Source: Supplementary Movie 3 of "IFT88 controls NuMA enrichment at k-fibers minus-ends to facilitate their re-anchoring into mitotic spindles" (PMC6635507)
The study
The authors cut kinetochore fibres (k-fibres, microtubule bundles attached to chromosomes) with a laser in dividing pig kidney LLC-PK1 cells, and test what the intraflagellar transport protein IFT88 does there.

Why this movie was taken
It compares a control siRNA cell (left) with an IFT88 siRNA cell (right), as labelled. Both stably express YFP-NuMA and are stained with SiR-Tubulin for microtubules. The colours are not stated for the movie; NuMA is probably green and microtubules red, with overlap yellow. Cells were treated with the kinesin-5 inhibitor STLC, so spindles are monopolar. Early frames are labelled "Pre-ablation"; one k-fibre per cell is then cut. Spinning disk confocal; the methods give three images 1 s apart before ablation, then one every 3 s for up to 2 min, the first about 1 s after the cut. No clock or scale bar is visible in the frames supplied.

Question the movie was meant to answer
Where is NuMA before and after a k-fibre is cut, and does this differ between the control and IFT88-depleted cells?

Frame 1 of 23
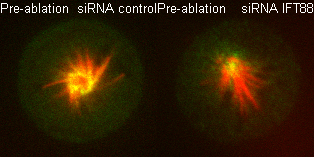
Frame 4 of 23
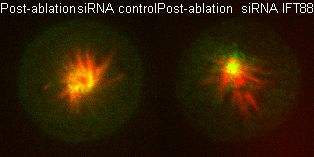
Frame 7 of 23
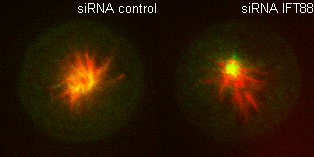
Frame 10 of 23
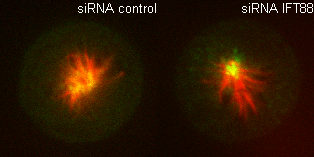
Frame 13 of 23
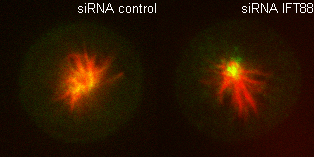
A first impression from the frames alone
The cut fibre is refilled in place while its stub is hardly moved. Seen: after the cut, the stub's outer end stays almost where it was in the cell. Tubulin signal fills the gap, mainly from the pole side, until the fibre looks continuous by about frame 13. No distinct NuMA collects at the stub's inner end. Known: a severed k-fibre is normally marked by NuMA at its new minus ends and pulled poleward by dynein. Inference: a reconnection route that needs little transport may take over, such as polar microtubules growing into the gap or the stub zippering onto its neighbour. That route may always run alongside dynein hauling and only become visible when hauling fails. Incomplete severing, bleaching recovery and projection overlap remain possible.

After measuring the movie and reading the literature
Cut spindle fibre refills without clear stub hauling
In one IFT88-depleted cell, the gap cut in a spindle fibre filled with microtubule signal within about 28 seconds while the outer stub stayed put in the cell, but it was seen in only one of two depleted cells, and a change of focus, a damaged neighbouring fibre and pole drift prevent any claim about a separate repair route.

A kinetochore fibre, once cut, is expected to gather NuMA at its new minus-end and be pulled to the pole by dynein. The first reader saw, in the IFT88-depleted cell, a gap that refilled while the stub stayed still, and suggested a repair route needing little transport.

The tests that could identify such a route (marked tubulin, EB1 comets, z-stacks, re-cutting) are not in the released movies. The one test available, repetition, went against it: fast refilling with a still stub occurs in 1 of 5 cut fibres and 1 of 2 depleted cells. The second depleted cell recovered only 16% by frame 13.

In this one cell the refilling itself is in the pixels. Signal at the cut falls from 249 to 111 and recovers by half at frame 9 and 77% at frame 13, about 28 s after the cut. The outer tip stays at 49.4-49.6 px. No NuMA spot appears at the stub, though one is visible on the control stub. Two details change. The gap closes from both sides at about the same pace, although the positions closest to the pole recover first. And the stub is still only relative to the cell: the pole drifts toward it, and their separation falls from 44.1 to 42.0 px by frame 13 and 37.7 px by the end.

Several measurements weaken any growth reading. The laser also damaged the neighbouring fibre, which recovers to 122% of its starting brightness while an uncut fibre fades. Pole NuMA jumps from 170 to 241 and saturated red pixels fall from 128 to 20 at the cut, so the plane or focus probably changed. The gap never reaches background, so the cut may be incomplete. In the cell with tagged IFT88 the gap fills late, partly because the stub moves into it, so whether replete cells refill in place is untested.

The paper shows this cell only before and 3 s after the cut. It scores re-anchoring, delayed but achieved after depletion, and puts it before poleward transport in its model. Elsewhere, cut fibres regrow with dynein inhibited at 0.38 um/min (PMC10348741), too slow alone for this event, and stubs without NuMA stay detached (PMC5706958). What is left as new is a description of one event.

I favour ordinary re-anchoring of a damaged two-fibre bundle (about 45%), with focus change or an incomplete cut together about 40%. A distinct route is about 8%.

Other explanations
Focus change or spindle tilt bringing fibres into the plane (about 25%, and a likely contributor): for, pole NuMA jump and red-saturation drop at frame 4, neighbour recovering to 122%, uncut fibre dimming; against, the loss is local to the cut and recovery has some spatial order.
Incomplete cut or bleached SiR signal recovering (about 15%): for, the gap floor (about 94-111) stays above the far background of about 50, and recovery is nearly uniform at px 28-33; against, pole-proximal positions recover earlier, and the floor may be neighbouring or out-of-focus signal. Not excluded.
A distinct reconnection route unmasked by IFT88 or NuMA loss (about 8%): for, refilling with a still stub and no NuMA spot in this cell; against, 1 of 2 depleted cells only, the other reaching 16% by frame 13. Whether it also happens in IFT88-replete cells is untested, because stub movement confounds movie 1.
Normal dynein hauling as the main cause (about 7%): for, pole-stub distance does fall and the paper finds NuMA at 24% of depleted stubs; against, the tip does not move poleward in the cell frame and no NuMA spot is seen.

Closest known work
PMC6635507 (source, opened) is the nearest: the same cell and the same event scored as delayed re-anchoring with less NuMA. Differs: it does not describe the path of refilling or the stationary stub.
PMC10348741 (opened, passages): ablated k-fibres in dynein-inhibited PtK2 spindles regrow at 0.38 um/min (control 0.85), by plus-end polymerization. Same: recovery without pole-focusing force. Differs: slow, bipolar spindles, recovery by the stub, pole-side segment depolymerizes quickly.
PMC5706958 (opened, passages): NuMA-knockout RPE1 stubs are not transported and remain detached; with a NuMA C-terminal fragment the stub slowly polymerizes but stays detached. Same: no hauling without NuMA. Differs: no reconnection; that cell lacked NuMA entirely and had a disorganized spindle.
PMC6066604 (abstract only): severed kinetochore microtubules in crane-fly anaphase; chromosomes still move poleward.
Elting 2014, Sikirzhytski 2014, Maiato 2004 and Khodjakov 2003 are known here only as cited in the opened papers.
Left as new: only a spatial description of one re-anchoring event (gap closing from both sides with the tip stationary in the cell frame).

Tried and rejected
Fixed-line mean kymograph was ambiguous where the fibre shifts sideways, so a lateral-maximum kymograph was used. Uncut-fibre fading was not used as a bleaching correction because that fibre may tilt. Tips of other fibres gave mixed drift. The NuMA negative was checked against the control stub, where the spot is visible, though that is one stub in another cell and the focus change may hide a faint spot. Frame 5 has a drawn arrow that contaminates px 30-31 and the neighbour line, so those values were ignored. My earlier statement that movie 1 shows refilling is not depletion-specific was withdrawn: its stub moves into the measured window. Searches found no separate report of fast in-place refilling, but cover open-access titles and abstracts only.

